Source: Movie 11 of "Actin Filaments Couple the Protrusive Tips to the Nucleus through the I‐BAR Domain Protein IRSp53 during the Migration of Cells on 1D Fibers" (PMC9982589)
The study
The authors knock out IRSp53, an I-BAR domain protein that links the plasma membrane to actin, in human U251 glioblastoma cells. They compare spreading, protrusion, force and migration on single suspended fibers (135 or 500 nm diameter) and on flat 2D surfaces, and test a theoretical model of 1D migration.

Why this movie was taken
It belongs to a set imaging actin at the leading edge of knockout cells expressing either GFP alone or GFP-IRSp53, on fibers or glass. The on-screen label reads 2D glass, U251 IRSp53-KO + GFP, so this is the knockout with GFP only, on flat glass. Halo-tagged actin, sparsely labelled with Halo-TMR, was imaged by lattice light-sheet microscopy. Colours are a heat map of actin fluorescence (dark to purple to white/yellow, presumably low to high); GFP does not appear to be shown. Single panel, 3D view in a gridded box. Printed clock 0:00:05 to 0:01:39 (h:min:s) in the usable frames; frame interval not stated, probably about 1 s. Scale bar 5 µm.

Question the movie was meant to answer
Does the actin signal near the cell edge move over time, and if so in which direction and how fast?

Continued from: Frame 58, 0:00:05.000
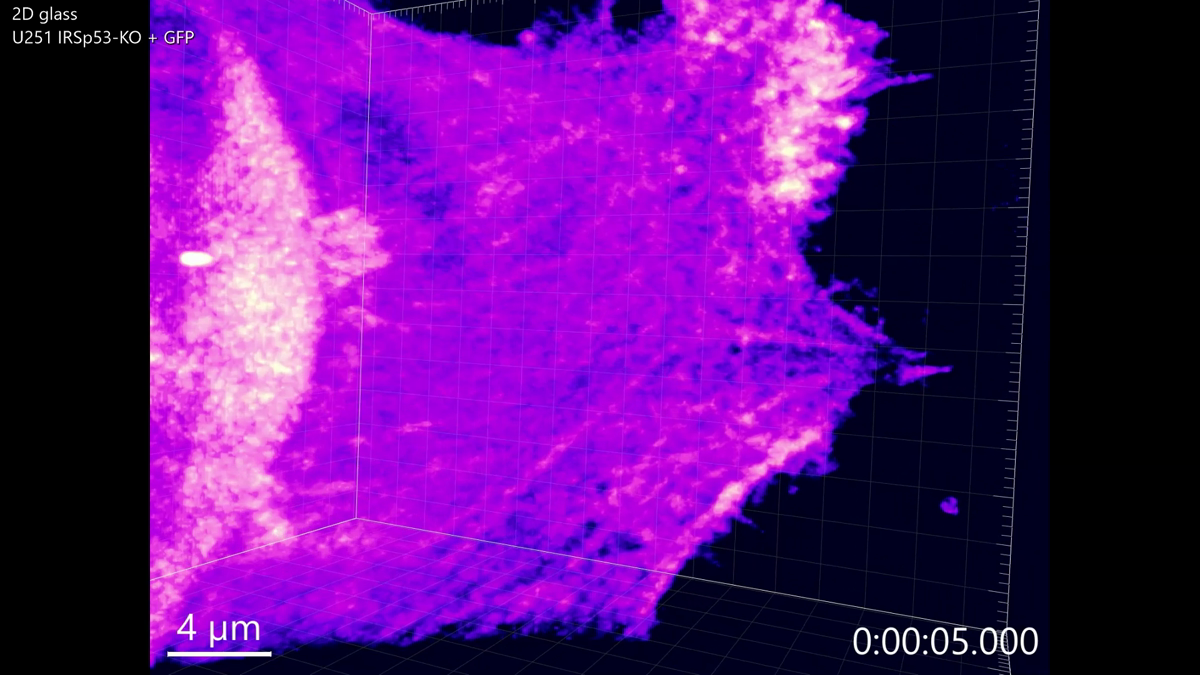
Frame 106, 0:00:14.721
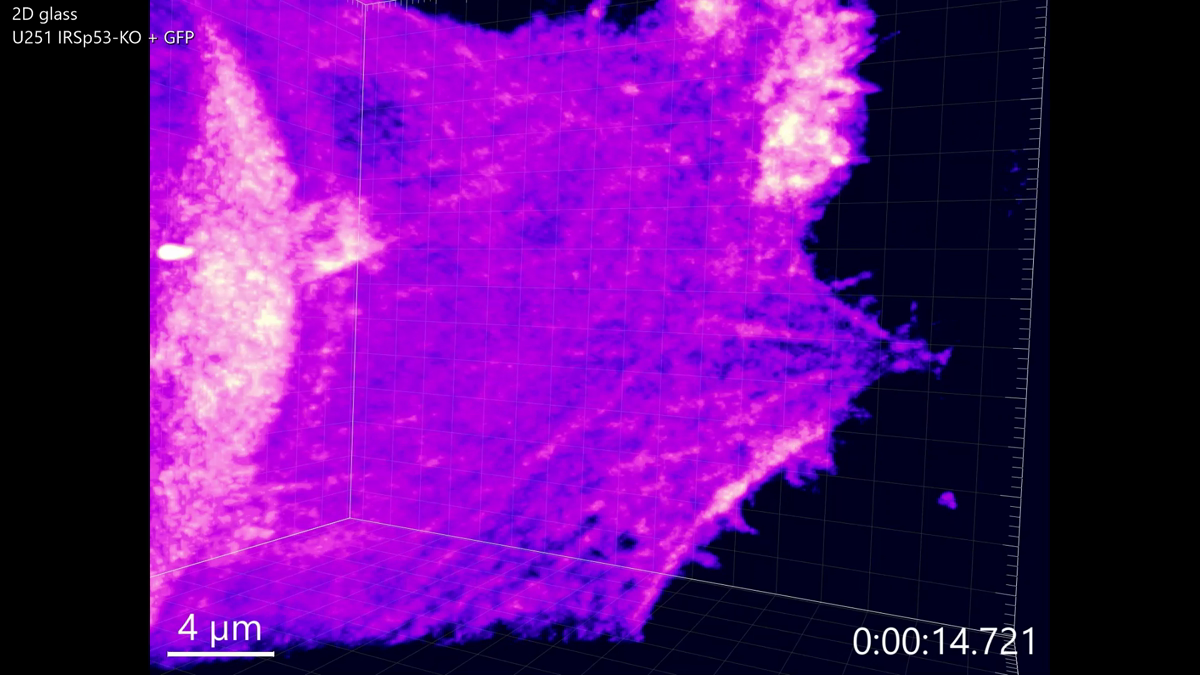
The clock now runs, and the knockout cell's edge remodels within ten seconds. In the cap, separate ribs merge into a more continuous dense band, and its lower end, nearest the inward-curving edge, fills in slightly both outward and toward the lamella. The rearward filling is under a micrometre: it fits retrograde flow, but new assembly behind the edge would look similar, and the clumps change too much to follow individually. The long projection shifts sideways along the cap, then fades or leaves view, while a short spike forms beside the pointed protrusion.

At that protrusion, the wedge reconnects to the bundles behind it, then its tip becomes blunter and frayed with little net advance. This weakens my idea of a passive, detached remnant. The flank bundle largely holds, suggesting more stable, probably tensed filaments. The patch at the foot of the body reorganises into a brighter-edged wedge, so it is an actively changing actin structure, possibly a ruffle.

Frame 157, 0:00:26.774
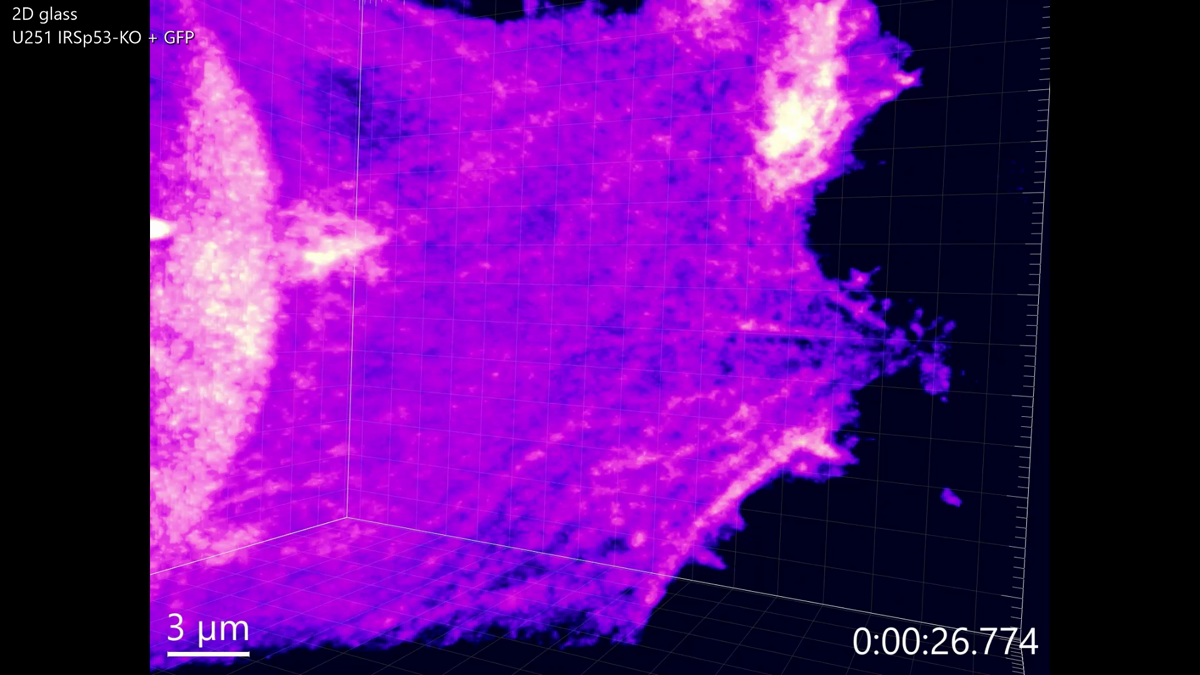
The knockout cell's cap reorganises rather than simply advancing. A spike on its outer edge lengthens from about 19 to 21 s, then its base broadens into an actin-containing point roughly 1-2 µm beyond the dense core. The edge between that point and the inward curve loses its short spikes and pulls back by up to about 1 µm after 20 s. New assembly has probably bundled at the spike and filled in around it, while neighbouring filaments disassemble or retract. This finger-like growth occurs without IRSp53, so other factors, perhaps formins or VASP, must suffice.

The cap's two parts behave differently. The dense core nearest the inward curve intensifies but hardly shifts, so assembly could be balancing slow flow there. Farther along the cap, a bright actin ridge starts to creep inward, by roughly half a micrometre by 27 s, which fits retrograde flow. The small fragment on the glass holds steady.

At the pointed protrusion, the tip splays and breaks into clumps without net advance, and its neighbouring spike becomes shorter and knobbier. That suggests local filament turnover, against my prediction that the wedge would hold while cap clumps moved. The flank bundle persists, but its front end becomes hooked and forked.

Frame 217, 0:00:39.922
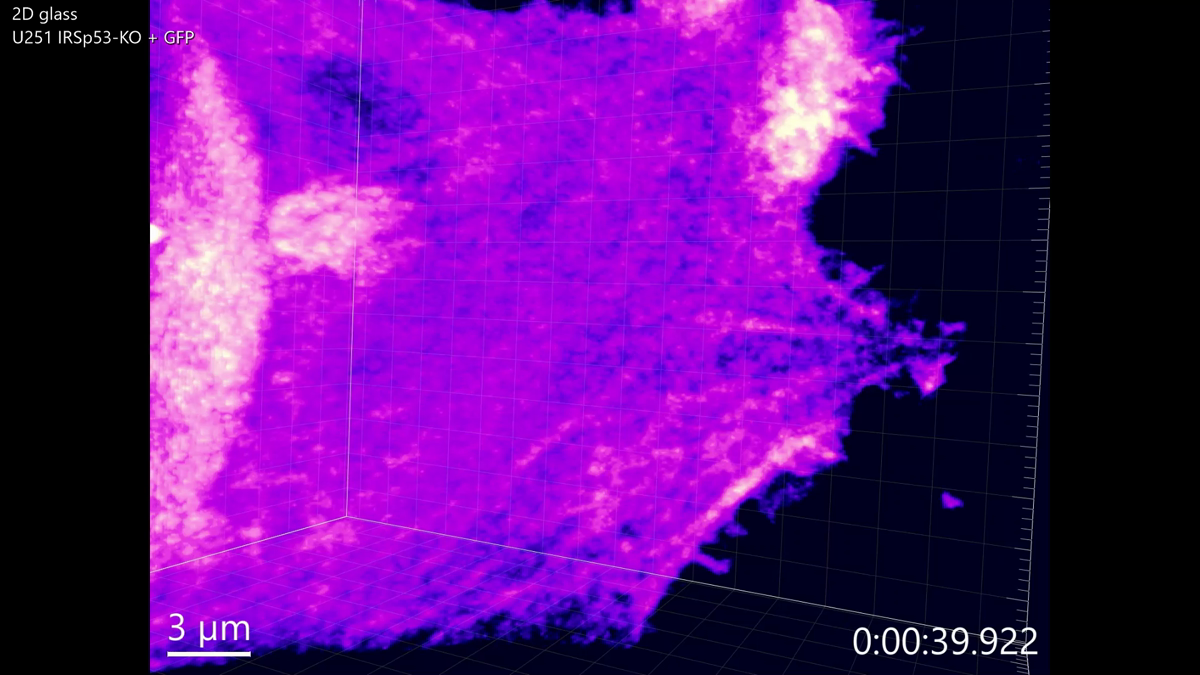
The knockout cell now pushes out the stretch of cap edge that had slipped backward, so that retreat was one phase of a protrusion-retraction cycle. A spike appears there by about 33 s, and thinner actin then fills in around its base, carrying the edge roughly 1 µm outward by 40 s. The neighbouring point persists until about 38 s, then frays into short spikes. Local bursts of assembly probably alternate with disassembly or retraction. The dense core beside the inward curve spreads and loses contrast without rearward displacement. Farther along the cap, the bright actin ridge keeps moving inward, about half a micrometre in this interval, a rate of roughly 2-3 µm/min. That fits retrograde flow in one part of the cap.

At the pointed protrusion, the loose clumps condense by 31 s into a fork that persists. One prong thickens into an actin-rich triangle that drifts slightly inward as it brightens, perhaps an adhesive foothold being reinforced, though a firm foothold should not slide.

The patch at the foot of the body broadens into a rounded, more uniform lobe. The turning view narrows the visible body front and uncovers part of the lobe, so only some of this is growth; a dorsal ruffle or a small cortical bulge could explain it.

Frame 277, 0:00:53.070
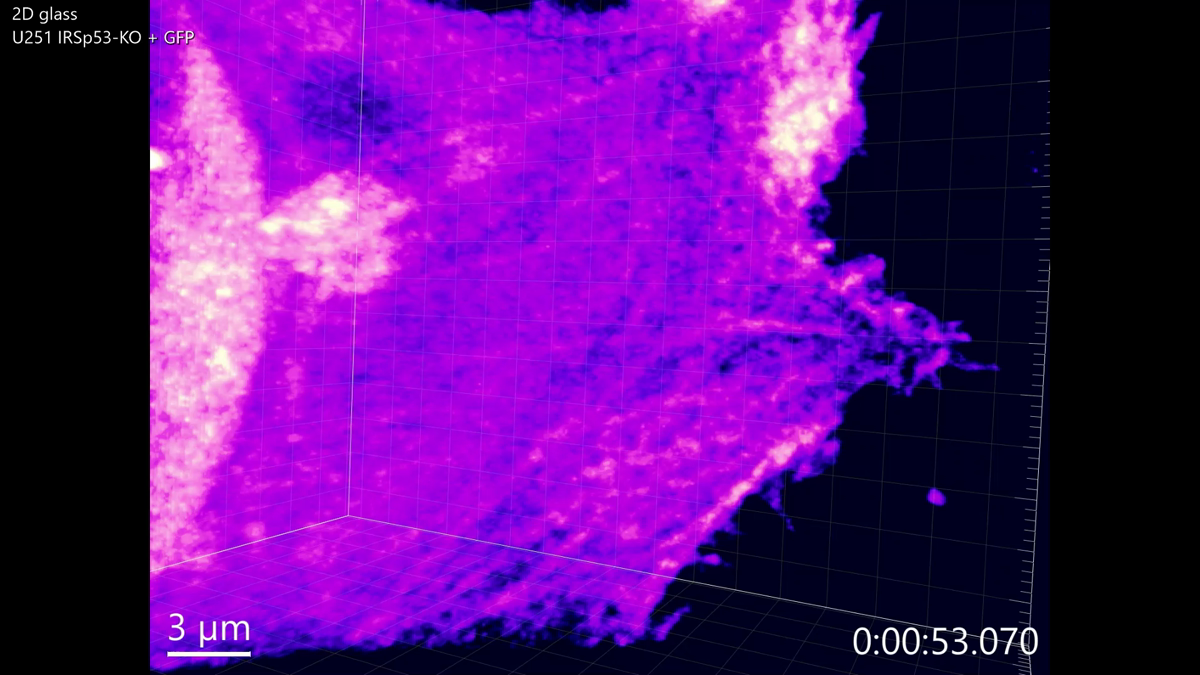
The knockout cell shifts its protrusion from the cap to the pointed corner. The cap's outer edge stays spiky until about 46 s, then smooths and withdraws roughly 1 µm, while the nearby inward curve fills slightly outward. A bright actin rim moves in with the retreating edge, and actin features in the part of the cap farther from the inward curve drift inward at about 2 µm/min relative to the lamella, the clearest retrograde movement so far. The core beside the inward curve and the core's inner border do not move with them, so the network is not sliding back as one piece. Local disassembly or membrane retraction probably adds to the edge's faster retreat, and myosin pulling is possible but not reported here.

At the pointed corner, actin bridges the fork's prongs from about 42 s, and the tip becomes a broader, lacy front with a raised shoulder. From about 46 s a filopodium-like spike lengthens from the lower prong, reaching 1-2 µm without IRSp53. The actin-rich triangle slides inward and disperses meanwhile, which argues against my idea of a foothold being reinforced; its filaments were probably recycled or rearranged into the new front.

The lobe at the foot of the body enlarges and gains a bright crest, which favours a dorsal ruffle over a passive bulge.

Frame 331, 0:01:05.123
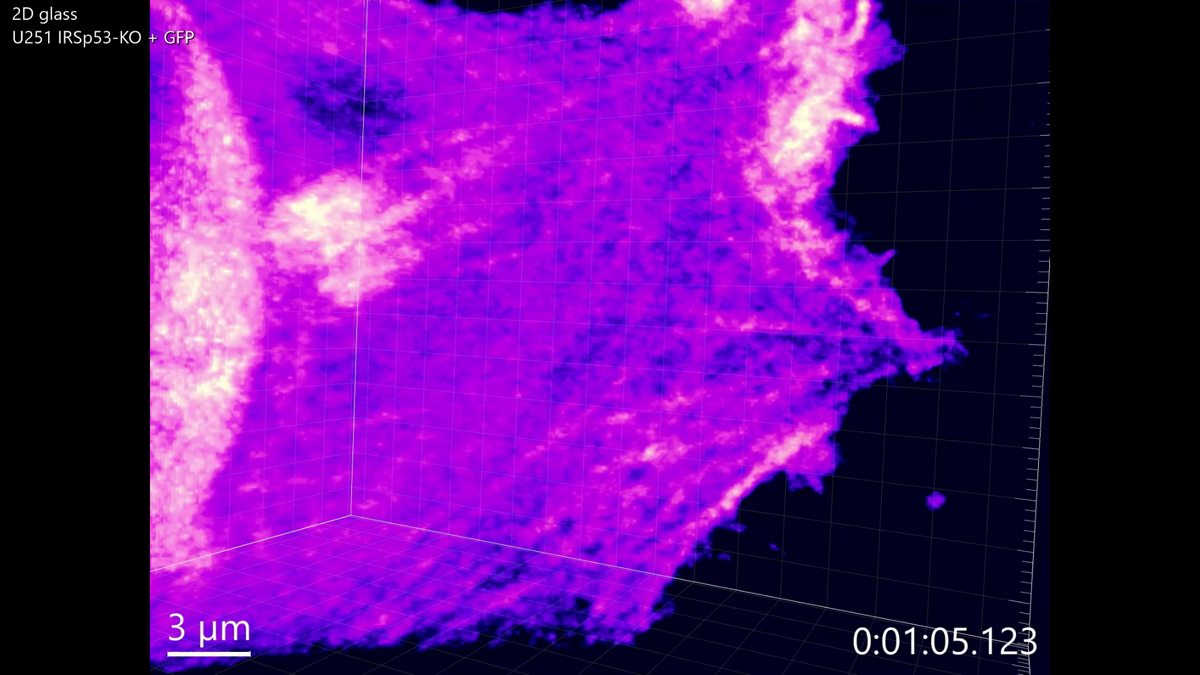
The knockout cell returns protrusion mainly to the inward curve beside the cap, so the shift toward the pointed corner in my last note was brief. The curve fills out by about 1 µm from about 55 s, and an actin-rich band now links cap and corner. From about 58 s a dense actin rib also grows from the cap's core toward the edge and becomes a thick spike by 65 s, its tip gaining roughly half a micrometre, probably through local assembly and bundling. The cap edge between that spike and the curve does not advance and even slips back slightly. Weaker actin spreads under 1 µm rearward behind the lower cap; flow or assembly in place could explain this, and no speed can be assigned in this interval.

The pointed corner narrows. Its lower filopodium-like spike persists to about 61 s, then shortens and is gone by 65 s, while the raised shoulder sharpens into a short spike. Finger-like extensions therefore still form and turn over without IRSp53.

The lobe at the body's foot brightens and fans into forward-pointing streaks, suggesting a ruffle with bundled filaments.

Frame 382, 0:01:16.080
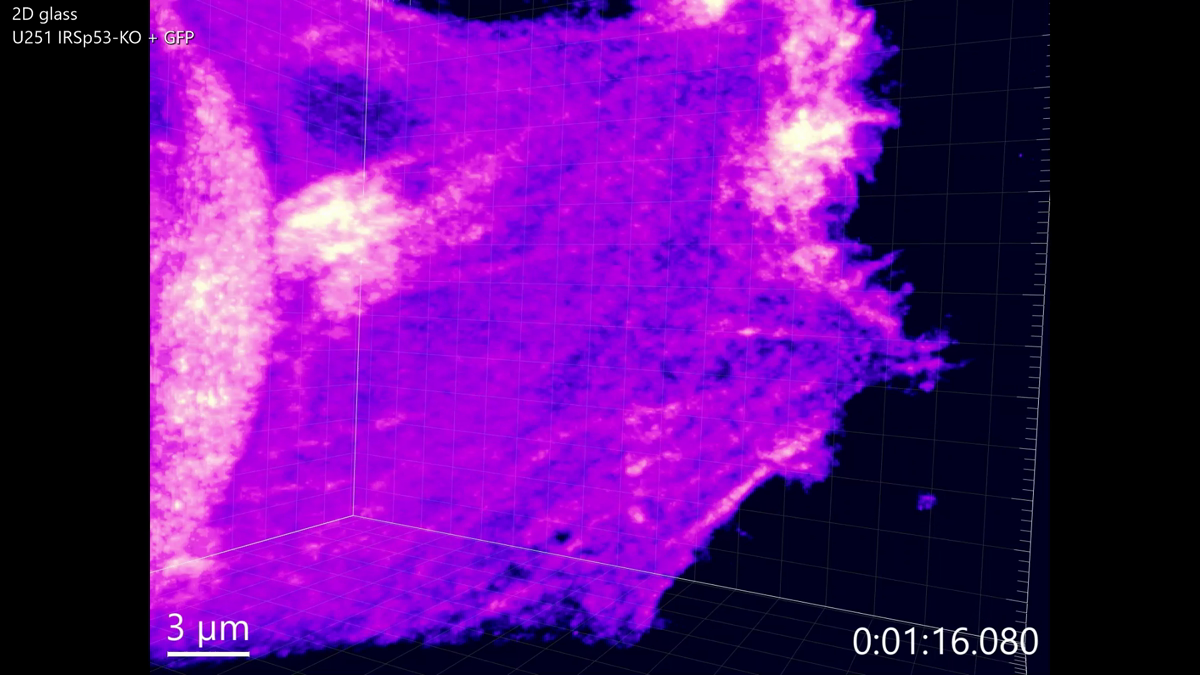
The knockout cell keeps pushing out the cap and the neighbouring inward curve, so the advance in my last note persists. The thick spike stays rooted in the cap's core. Its tip creeps forward until about 74 s, then advances further, nearly 1 µm in all, as thinner actin fills in around its base. Below it, bumps and short fingers invade the curve from about 72 s, followed by a thin veil. Assembly probably leads along bundles and then spreads between them.

The core brightens late, but its inner border keeps no consistent rearward drift and only fainter actin appears behind it. Accumulation in place therefore explains this as well as slow retrograde flow.

The pointed tip rounds up by 68 s, forks by 71 s and frays with almost no net advance. Its shoulder spike persists and a second finger lengthens beside it, again without IRSp53.

The lobe at the body's foot broadens and its forward streaks strengthen, still favouring a ruffle. Slight turning of the view makes small shifts of the body unreliable.

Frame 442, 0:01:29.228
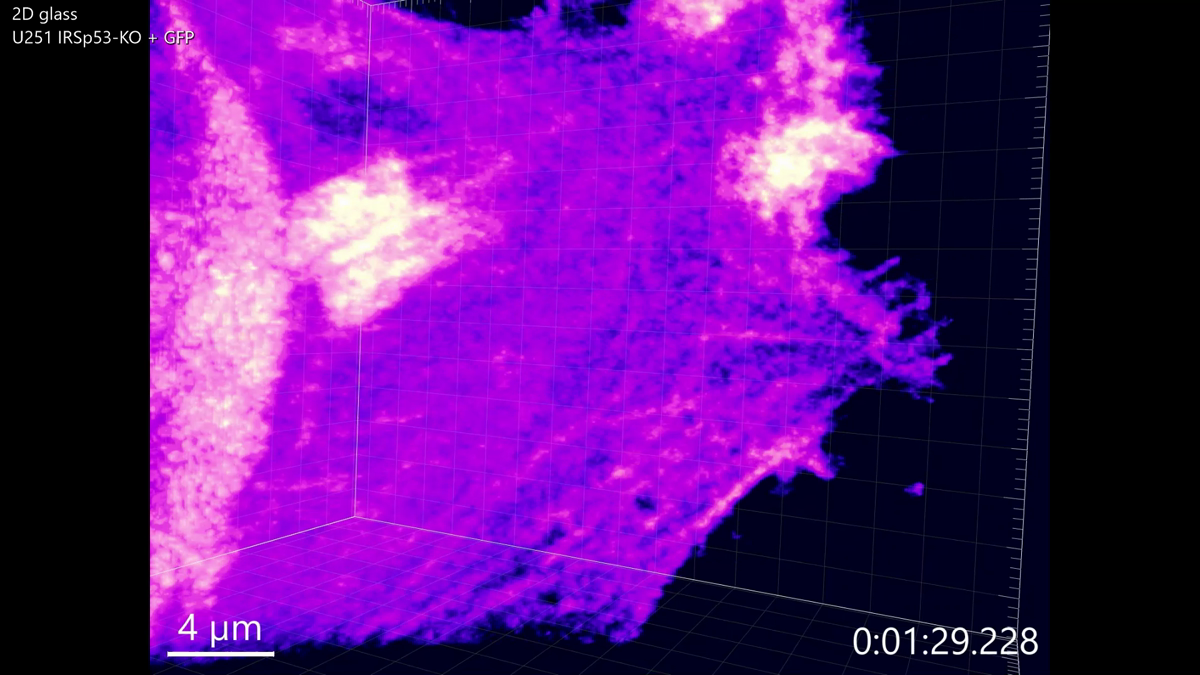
The knockout cell stops filling the inward curve and concentrates actin on either side of it. Beside the cap, the thin veil noted earlier lasts until about 82 s, then withdraws by about 1 µm, leaving a smooth notch by 89 s. The thick spike and its neighbours merge into a dense wedge with little further advance, probably as assembly fills the spaces between bundles. The wedge's small apparent inward shift is no larger than the turning view produces, so it shows no flow. Farther along the cap, away from the curve, actin features do move inward at roughly 1-1.5 µm/min relative to the lamella, although the edge there is not retreating steadily. Retrograde flow in that part of the network is therefore more likely than simple collapse of the edge.

The pointed corner broadens without net advance: its tip branches sideways by 82 s, while the shoulder fingers lengthen and curve, forming a lacy fan with open loops by 89 s. Long fingers thus still form without IRSp53, but their bending suggests weak anchorage to the glass.

The lobe at the body's foot brightens and enlarges, with parallel streaks, as expected of a growing ruffle with bundled actin.

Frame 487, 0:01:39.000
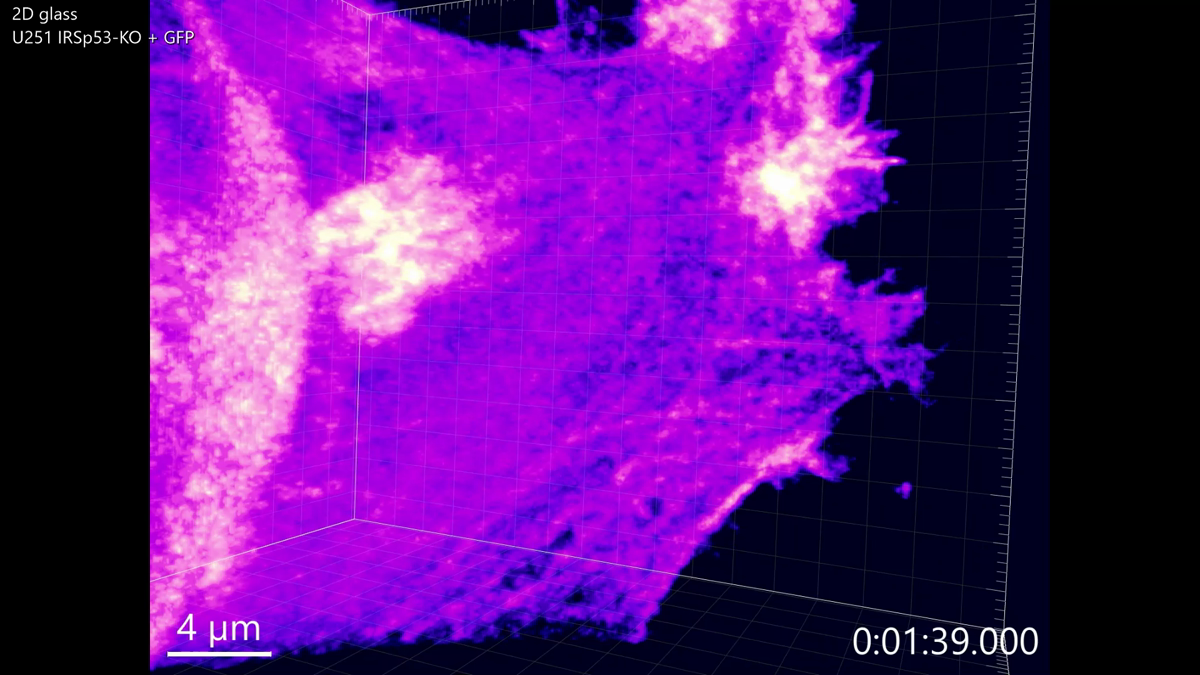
The knockout cell reopens its dense cap wedge into separate bundles, so the merging in my last note was temporary. From about 93 s actin thins between radiating ribs, a curved finger appears along the cap's outer side, and by 99 s a thin central spike extends just beyond the weaker edge. Between the ribs and the notch, a thin veil pushes the cap edge outward again by about 1 µm. Actin is probably lost between bundles while their tips and this veil keep assembling. The brightest core becomes more compact and sits further from the edge because the edge has advanced and the outer wedge has faded; the core itself does not drift rearward. Farther along the cap, actin features still move inward slowly, at about 1 µm/min relative to the lamella.

At the pointed corner, thin actin fills the open loops from about 96 s, making a blunter front while the longest shoulder finger shortens. Fingers may thus scaffold a veil, again without IRSp53.

The ruffle-like lobe at the body's foot grows a little more, rounds up and its streaks blur, suggesting its bundles are loosening.

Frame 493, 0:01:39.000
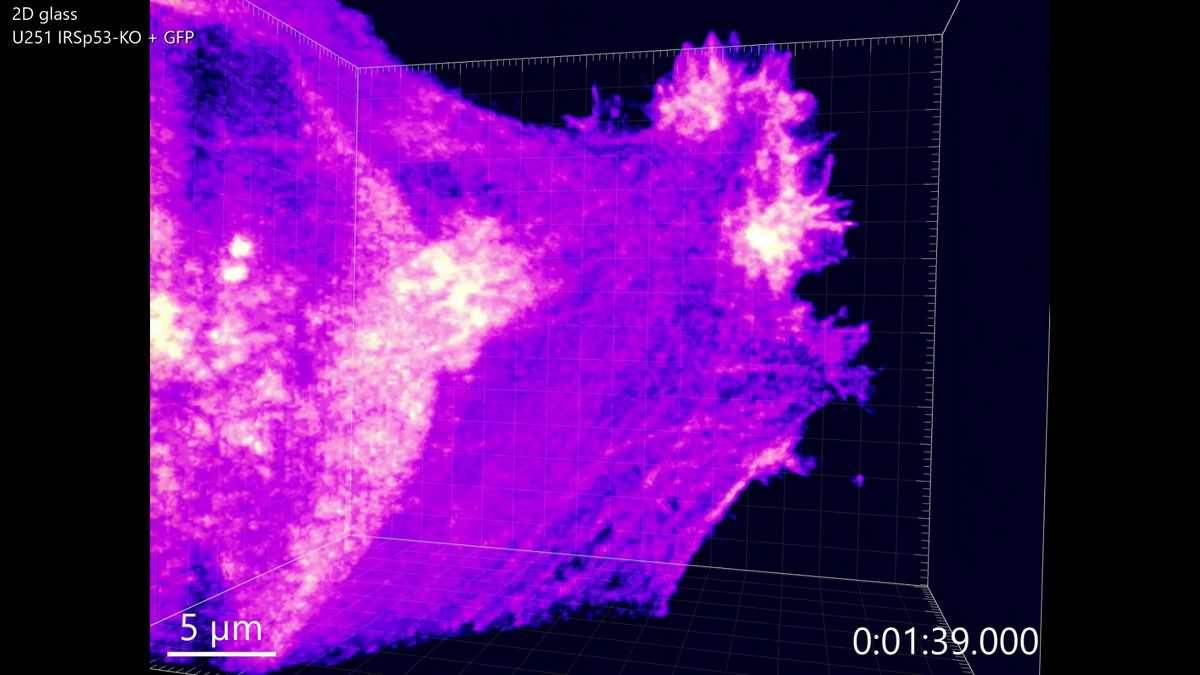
The knockout cell is held at its last moment, 99 s, so actin neither flows nor turns over here. The dense core, its radiating ribs and the pointed corner keep their arrangement as the view pulls back and turns.

The wider view brings back two compact spots in the cell body, but they now sit much closer together than at 5 s, about 1.2 µm apart instead of 3-4 µm, and no longer include one clearly larger spot. If they are the same structures, they moved and changed while out of view, so a fixed aggregate is less likely than mobile ones, such as actin-coated vesicles; they could also be new structures.

The body's front swings forward until it meets the lobe at its foot, while the lobe keeps roughly its place relative to the lamella and cap. The lobe therefore probably lies low, which slightly weakens my reading of a tall dorsal ruffle; a low ruffle or cortical fold remains possible. Its gap from the body in recent frames partly reflected viewing angle, so it should not be read as the lobe detaching or migrating.

